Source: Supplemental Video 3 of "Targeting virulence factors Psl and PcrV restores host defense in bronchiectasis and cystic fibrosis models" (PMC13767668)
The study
The authors embed P. aeruginosa in agarose beads (sieved to roughly 40-100 µm), deliver them into mouse lungs through the oropharynx, and use intravital microscopy in living, anaesthetised mice to film how immune cells behave around the beads at different stages of infection.

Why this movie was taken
It is the earliest time point in a series on alveolar macrophages, the resident phagocytes of the alveoli, in wild-type mice. Macrophages (blue) were labelled with the phagocytic dye PKH26 five days before infection; P. aeruginosa beads are green. Spinning-disk confocal, 10x objective; the methods give z-stacks 50 µm deep in 5 µm steps. Recorded from about 15 min to 3 h after infection; the printed clock starts at 0 and runs to about 2 h 33 min. Thin coloured lines are example macrophage tracks, coloured by time (bar above the clock). Single panel, scale bar 30 µm.

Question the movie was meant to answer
Do alveolar macrophages move in the first hours after the beads arrive, and if so, how and where relative to the beads?

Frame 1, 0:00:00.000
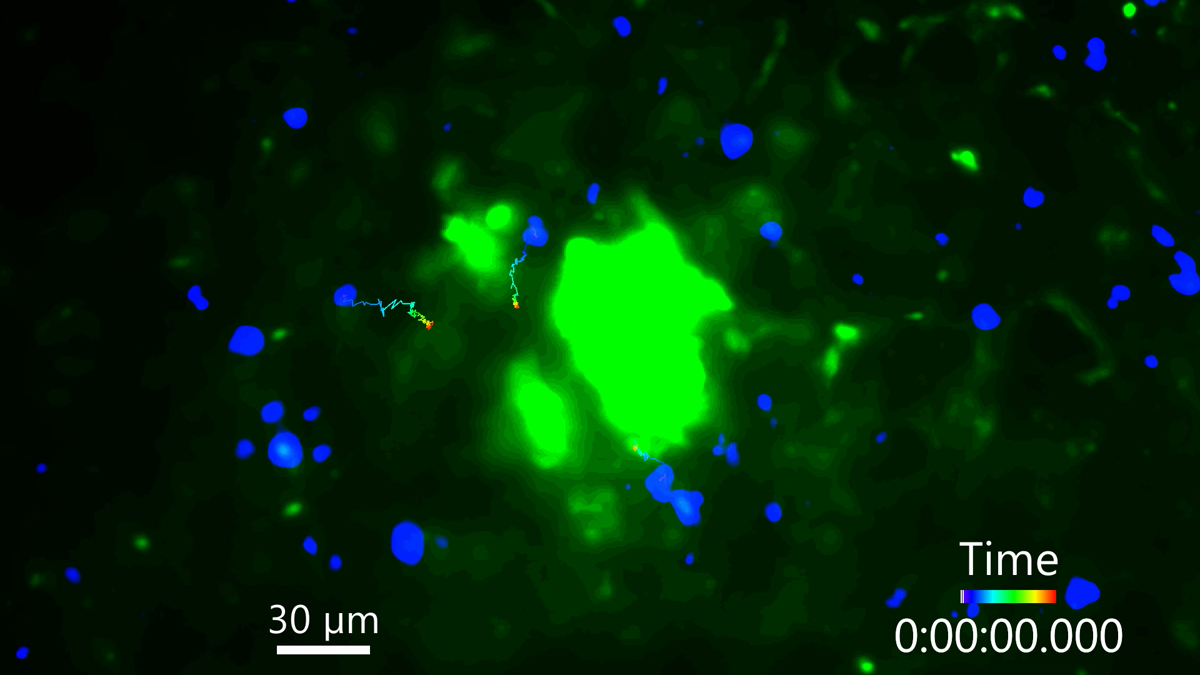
Alveolar macrophages are the resident phagocytes of the air spaces. They crawl over the thin epithelium and clear inhaled particles and microbes, usually before neutrophils are needed. PKH26 was given five days before infection, so it should mainly mark phagocytes already in place, not newly recruited cells. The challenge here is a mass of *P. aeruginosa* in agarose roughly 60 by 80 µm across, with smaller bacterial bodies beside it. It is far too large for one macrophage, about 10 µm wide, to engulf. The experiment asks whether these cells detect it, probably through bacterial products or signals from the epithelium, and move to it.

About 15 minutes after infection, the macrophages are still scattered through the tissue and have not surrounded the bead. Most lie well away from it, while two touching cells sit just off one end and another lies between the main mass and a smaller one. Many are rounded. Some of the smallest labelled spots may be fragments or cells only partly in the imaged volume, but one bright macrophage carries four such spots, all about 12 µm from its centre, a regularity that suggests imaging ghosts more than satellite cells. Faint curved lines elsewhere are probably autofluorescent alveolar walls.

The three drawn tracks already show later positions: two end nearer the main bead, and one passes alongside it. They are chosen examples, so they cannot show what the whole population does.

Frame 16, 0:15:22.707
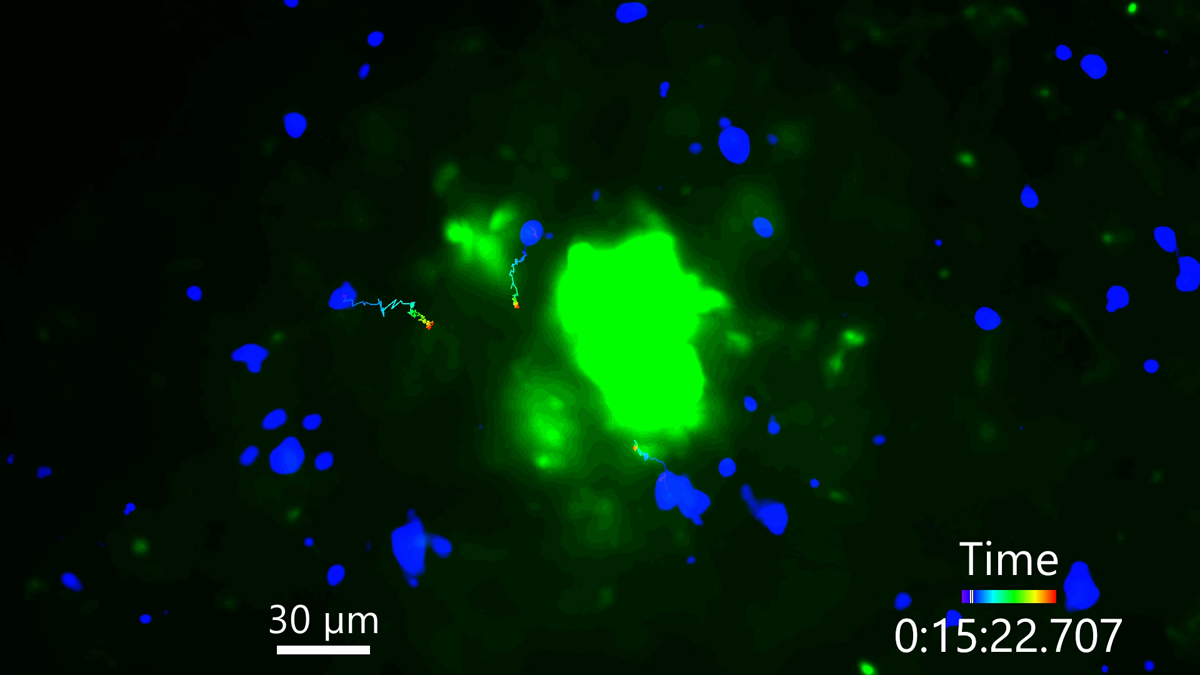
Over the first 15 minutes, the macrophages mostly stay where they sit and do not yet travel to the bead. The tracked cell between the bacterial masses and the one farther out move less than 2 µm. The pair off the bead's end briefly separates, then presses back together without getting closer. This may be a lag while the cells detect bacterial or epithelial signals and reorganise their actin, although resting macrophages can also extend and withdraw processes without infection.

The clearest possible probing is by a large macrophage beyond the bead's opposite end: a small body appears on its far side by about 4 minutes, is joined to it by a neck from about 6 to 12, and has shrunk to a nub by 15. It lies about 11 µm from the cell's centre, where faint spots also ring other bright macrophages, so an imaging ghost could contribute to this "process". The same doubt applies to the arms that another distant macrophage shows at the end. Late in the interval, a cell beyond the pair shows a longer tail-like extension roughly toward the bead, which fits a true protrusion better.

The smaller bacterial mass and the alveolar walls fade together. A shift in imaging depth could explain this, so the fading is not evidence of bacterial clearance.

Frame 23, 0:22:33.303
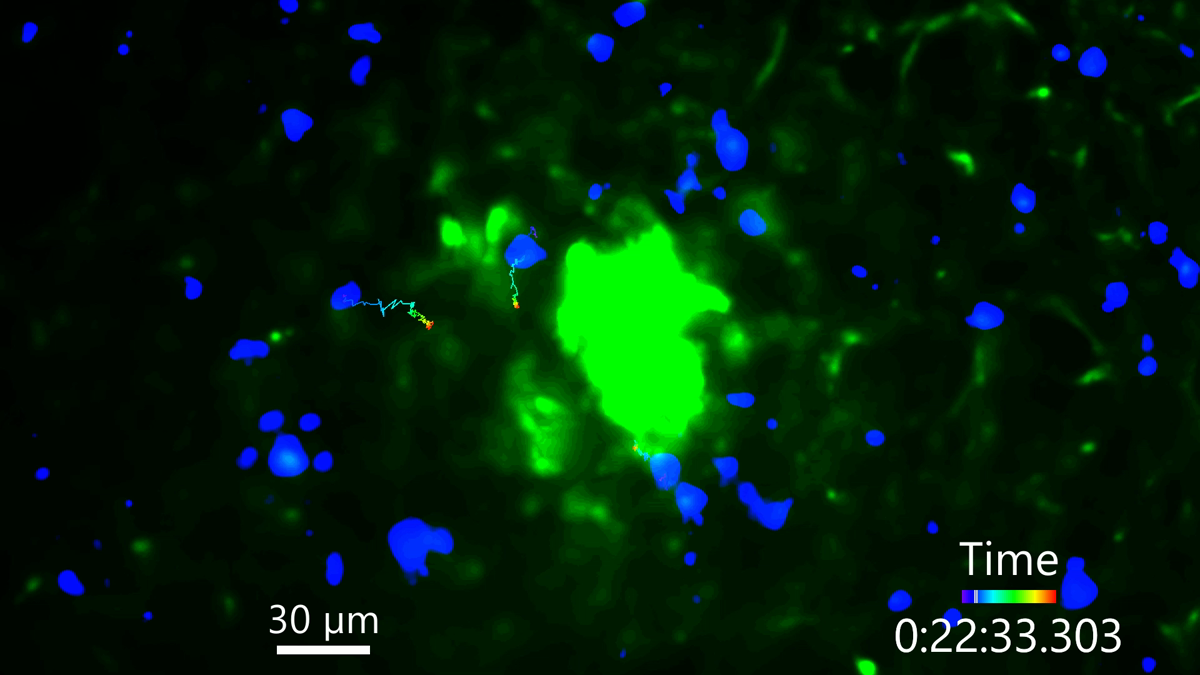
The lag is ending for the macrophages nearest the bacteria: two tracked cells begin to crawl while most of the population stays put. The pair off the bead's end comes apart. The nearer cell stretches toward the bead, then rounds up about 6 µm closer, while its partner hardly moves. From about 18 minutes, the macrophage between the bacterial masses becomes broader and more angular and shifts a similar distance, but along the bead's flank and not straight at it.

These steps, roughly 1 µm/min, fit actin-driven crawling. Tissue drift is unlikely because the outer tracked cell and the distant cluster stay in place. Bacterial products or epithelial signals may be strongest near the bead, although three chosen tracks cannot prove chemotaxis. A small labelled body beside the bead also elongates toward it.

An angular body and several smaller ones appear past the bead's opposite end in the last minute, just as the alveolar walls sharpen, so a focus change could explain them better than recruitment.

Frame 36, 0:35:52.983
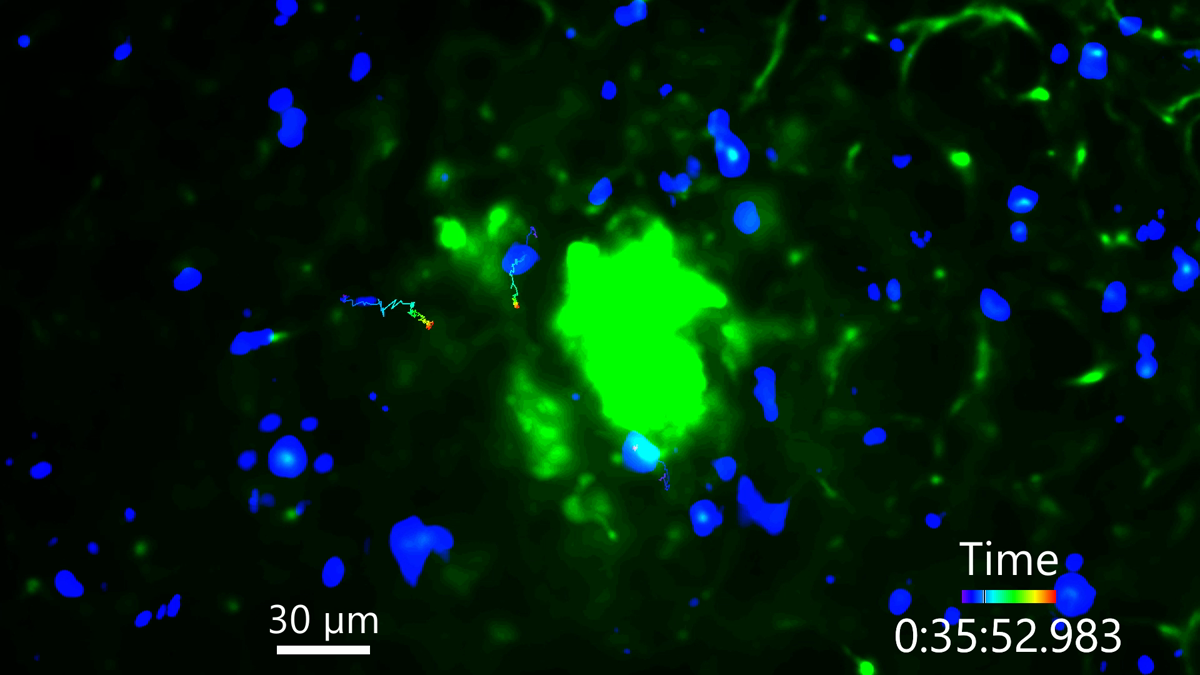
The nearest macrophage reaches the bacterial mass and stops, changing from crawling to apparent contact. It covers about 10 µm, mostly between 26 and 32 minutes, then holds its position at the bead's end. Its label now overlaps bacterial signal, which would fit adhesion or early sampling of bacteria at the surface. In this projected view, one lying over the other could look the same, so this is not proof of uptake. The drawn track ends close by, suggesting that it will stay.

Its former partner instead shifts roughly 7 µm away from the bead, so nearness alone does not set direction; receptor sensitivity or the local alveolar surface may differ. The flank cell creeps only 2-3 µm along its path.

Two small bodies beside the bead become one elongated body lying along its flank, possibly parts of one cell; this weakens the earlier suggestion that it was reaching toward the bead. The outer tracked cell shrinks from view, probably leaving the imaged depth, since its track continues. Most distant macrophages remain in place.

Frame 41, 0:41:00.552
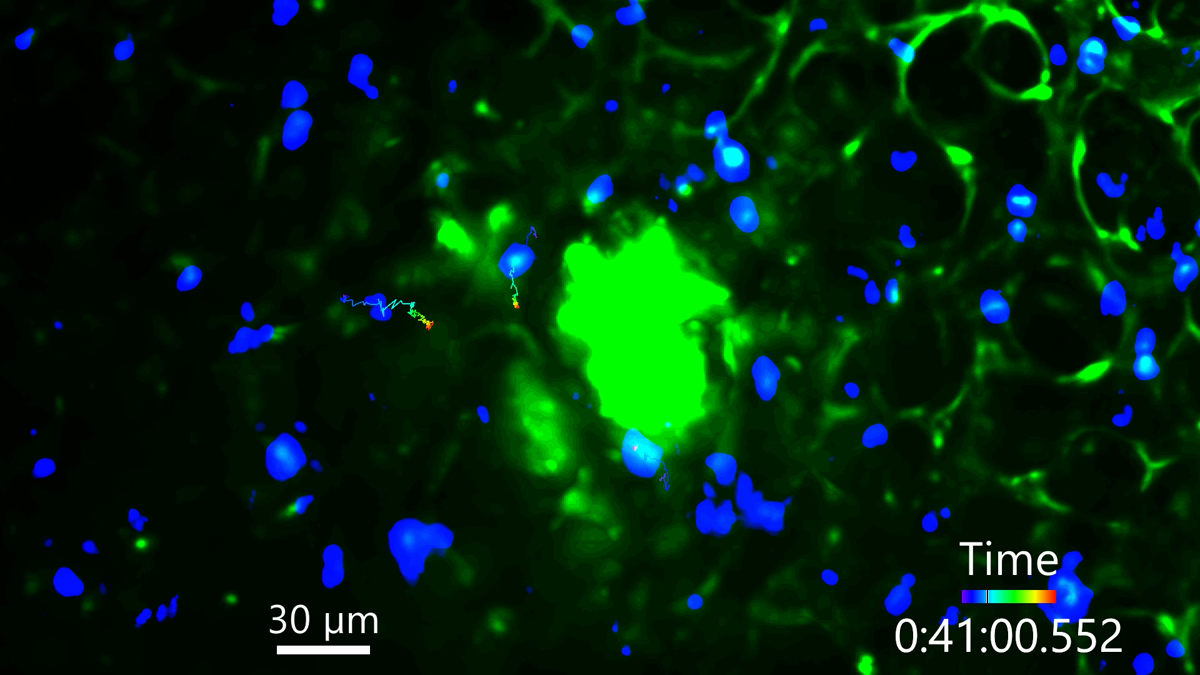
The macrophage that reached the bead has switched from travelling to holding on: it stays at the bead's end for the whole five minutes, as expected if it has adhered and is sampling bacteria too large a mass to engulf. The flank cell also pauses, so movement comes in bursts separated by rests.

The outer tracked cell reappears at about 38 minutes, roughly 10 µm closer to the bead than at the start. This supports the earlier reading that it left the imaged depth, and it probably crawled over the curved alveolar surface while hidden; its identity across the gap rests on the track.

The elongated cell along the bead's other flank shortens from about 18 to 14 µm as its trailing end draws in about 6 µm, more than its front advances, which fits actomyosin retraction. The former partner broadens, shifts about 3 µm sideways without coming back toward the bead, and meets the irregular macrophage beyond it (the cell that showed a tail earlier); contact or overlap in depth would look alike.

Most distant macrophages stay put. The alveolar walls sharpen again, so spots appearing there are weak evidence of recruitment.

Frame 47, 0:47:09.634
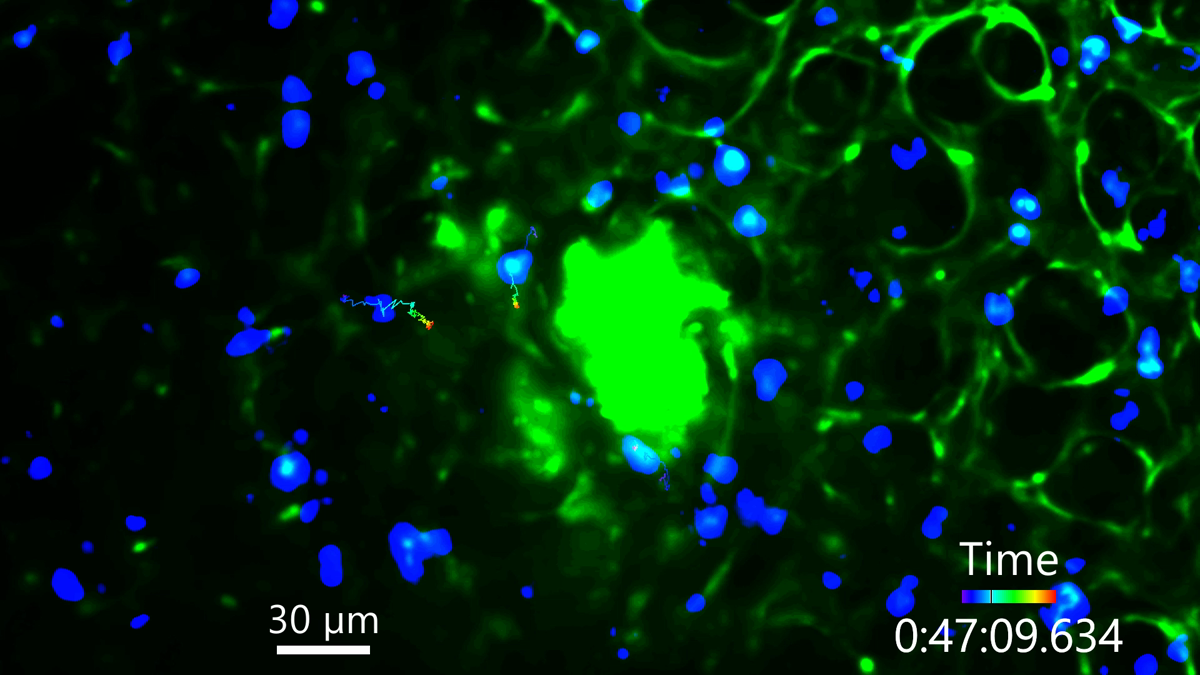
The macrophage at the bead's end stays anchored and changes shape without travelling. It narrows by about 43 minutes, stays narrow, and now lies as a slim body against the bead's edge. This would fit a cell flattening onto a target too big to engulf, its cortex reorganised by actin, though rotation in depth could look alike. Small labelled bodies persist beside it and along the bead's other edge, and could be processes, fragments or slices of cells. None of this shows uptake.

The flank and outer tracked cells advance only 1-2 µm, hardly more than the shifts of other cells, so their rest continues. The former partner and the irregular macrophage separate again, so their meeting was brief or only apparent. Farther out, a large round macrophage shifts about 5 µm, mostly around 45 minutes, but not toward the bead, so motility is not purely bead-directed.

The gap along the bead's flank sharpens along with nearby alveolar walls, which suggests altered depth more than bacterial clearance.

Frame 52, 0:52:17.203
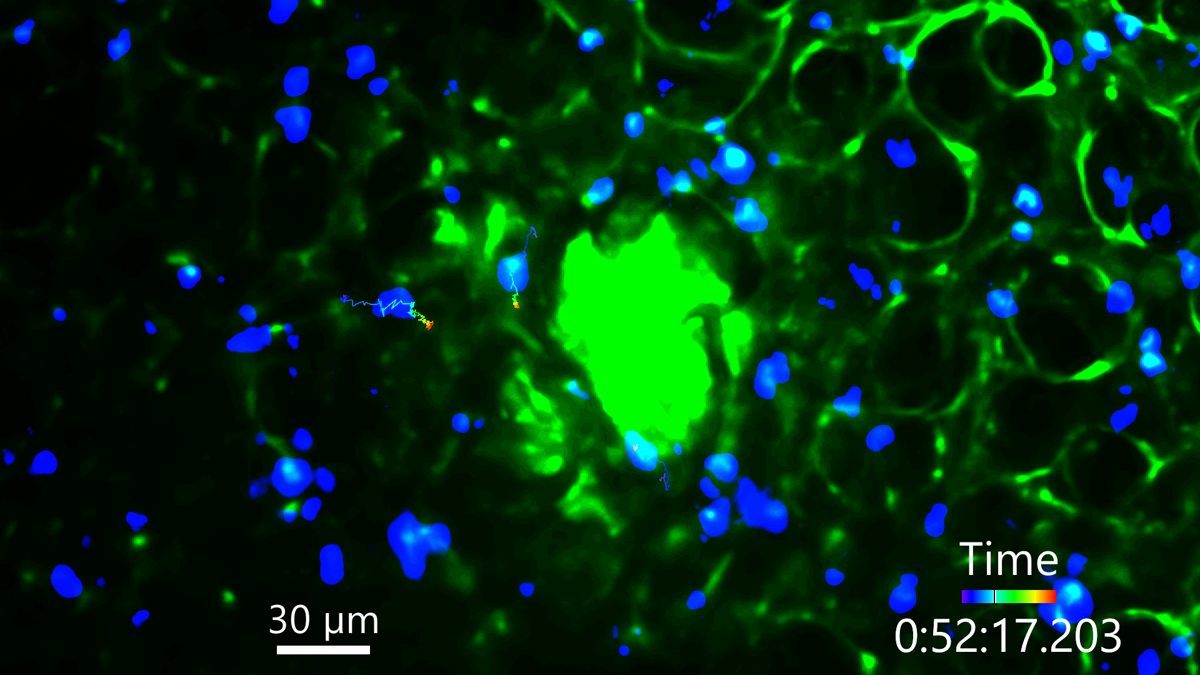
The two unanchored tracked macrophages resume slow crawling, so their pause was a rest and not an end to migration. The outer cell advances about 4 µm toward the bead, mostly between 48 and 50 minutes, and looks larger, either because it spreads or because more of it enters the imaged depth. The flank cell changes from angular to elongated along its path by about 50 minutes and shifts 2-3 µm; this fits actin polarising it along the alveolar surface, still beside the bacteria and not into them.

The macrophage at the bead's end remains anchored. It briefly shows a narrow tip against the bacteria near 49 minutes, then a broader edge, consistent with probing and spreading, although overlap in depth prevents any claim of uptake.

The irregular macrophage beyond it fills out in place. Small bodies appear abruptly away from the bead at about 49 minutes, so they may have entered the imaged depth. Most distant macrophages stay put. Nearby bacterial patches sharpen along with wall-like structures, which is weak evidence of bacterial growth.

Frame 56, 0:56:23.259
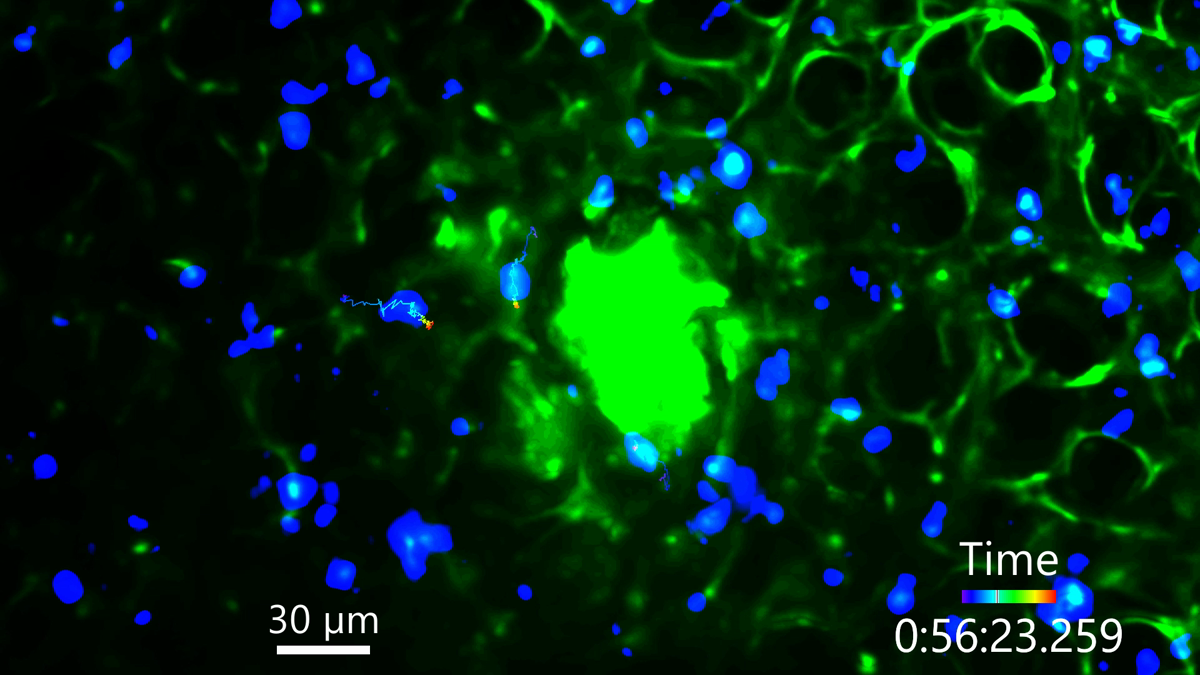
The macrophages near the bacteria keep their separate behaviours while others, both near and far, remodel their shape without approaching the bead. The outer tracked cell crawls another 3-4 µm toward the bead, mostly before 54½ minutes. The flank cell becomes a smoother oval and creeps only about 2 µm along its path; its apparent step in the last minute is largely shared by the whole field, so it is tissue movement. The anchored macrophage holds its place.

Just beyond it, the irregular macrophage narrows and stretches toward a third, rounded macrophage that lies between it and the bead, probably through actin protrusion and rear contraction. By the end the two outlines touch, while the former partner on its other side stays separate; true contact cannot be told from overlap in depth. Well away from the bead, one macrophage becomes branched, another flattens sideways and a third curves while shifting about 4 µm. Such changes fit local surveillance of alveolar surfaces, with no shared direction toward the bacteria. Several come in the last minute as alveolar walls also change, so depth may contribute.

The body on the bead's other side shrinks to a dot, by retracting or leaving the imaged depth.

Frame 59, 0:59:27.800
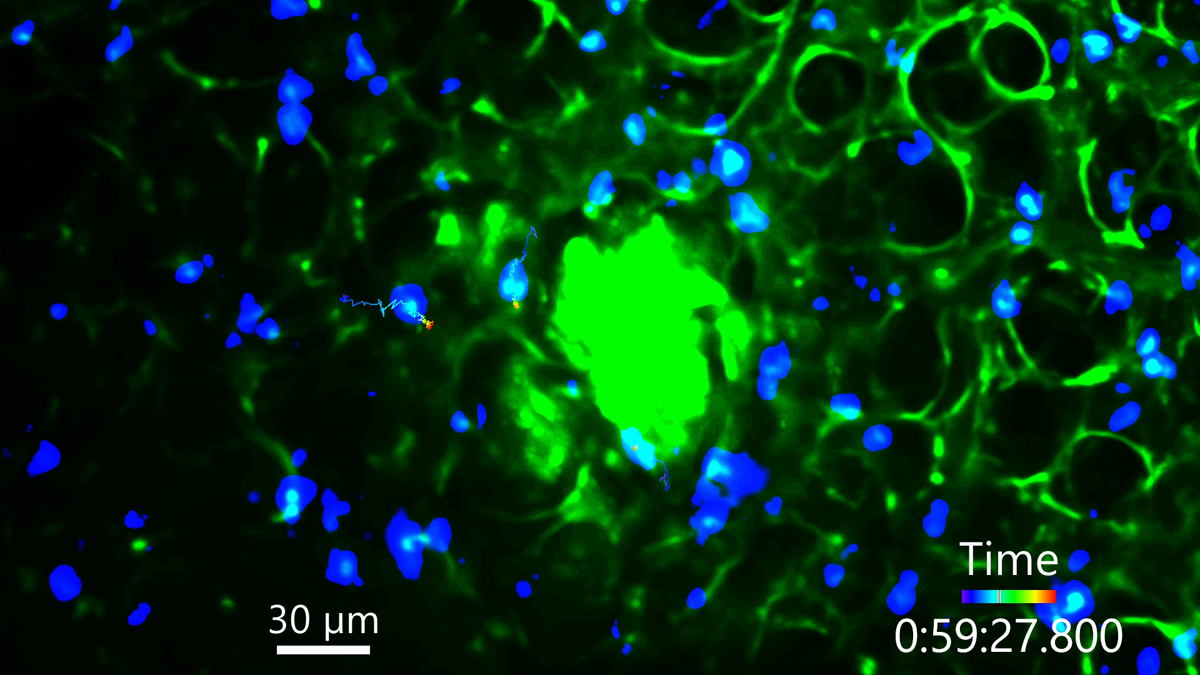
The macrophages near the bacteria pause again and tighten their shapes, with little net travel. The outer tracked cell draws in its sides and rounds up within about 2 µm of where it was, and the flank cell stays put while tapering at its rear into a teardrop. Both changes fit actomyosin contraction between crawling steps.

The anchored macrophage keeps its hold on the bead's end. Its tip narrows against the bacteria, and more of its body now overlaps bacterial signal. Closer adhesion or sampling could explain this, but so could overlap in depth, so it still does not show uptake.

Just beyond it, the irregular macrophage gathers its lobes within the first minute into a broad mass against the third, rounded macrophage, leaving a small piece behind, and stays there. The former partner touches the underside of this mass through thin bridges that widen by the end, so three labelled cells now form one cluster whose borders cannot be resolved. Farther out, the branched macrophage breaks up into a lobed body with small pieces beside it, and the flattened one rounds up against its neighbour by about 58½ minutes. The flattening at least was short-lived, and neither change became migration toward the bead.

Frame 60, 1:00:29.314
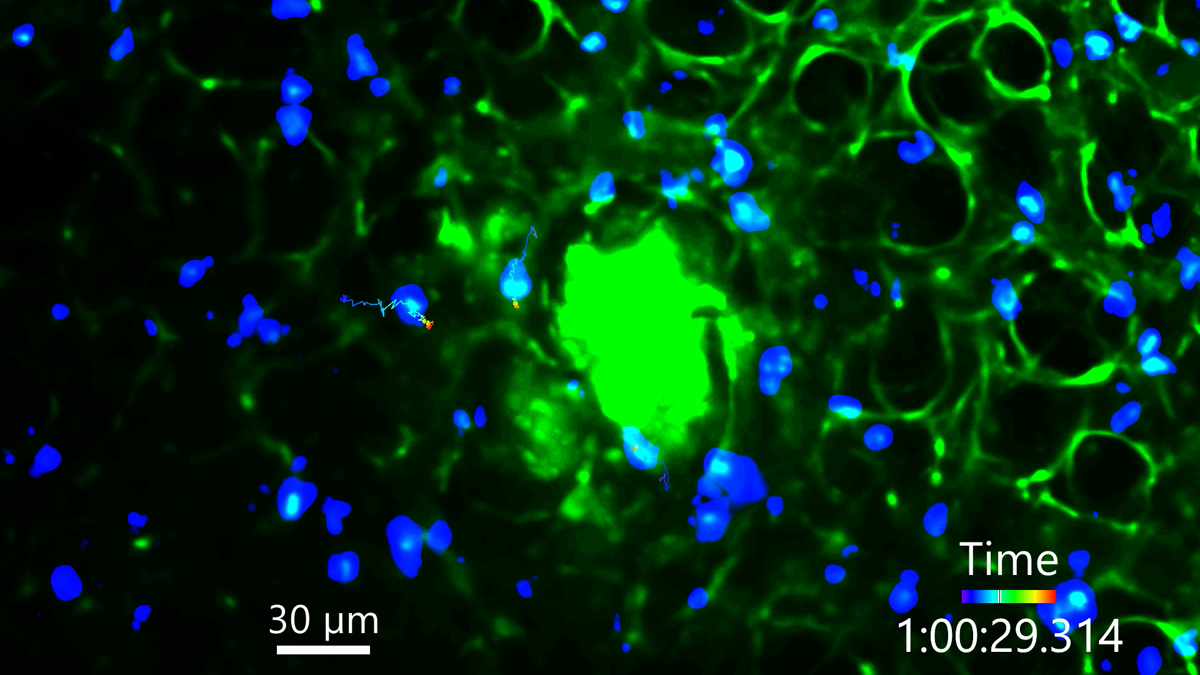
The macrophages nearest the bacteria remain in their pause: over this minute the outer tracked cell and the flank cell move no more than about 1 µm, and the flank cell keeps its teardrop shape. A minute is short compared with the rests seen earlier, so this does not mean migration has ended. The anchored macrophage still grips the bead's end and broadens slightly, probably small cortical adjustments during adhesion, with no sign of uptake. Just beyond it, the irregular macrophage stays pressed against the third, rounded macrophage, with the former partner joined below. The cluster is therefore more than a passing touch, although overlap in depth remains possible.

Well away from the bead, a large lobed macrophage narrows and separates from its smaller neighbour without travelling, consistent with brief local contact.

The bead's outline changes more than the cells do: the dark cleft along its flank lengthens while the smaller bacterial mass blurs and alveolar walls change. A slight shift in depth or tissue position explains this better than macrophages removing bacteria, since no labelled cell occupies the cleft.

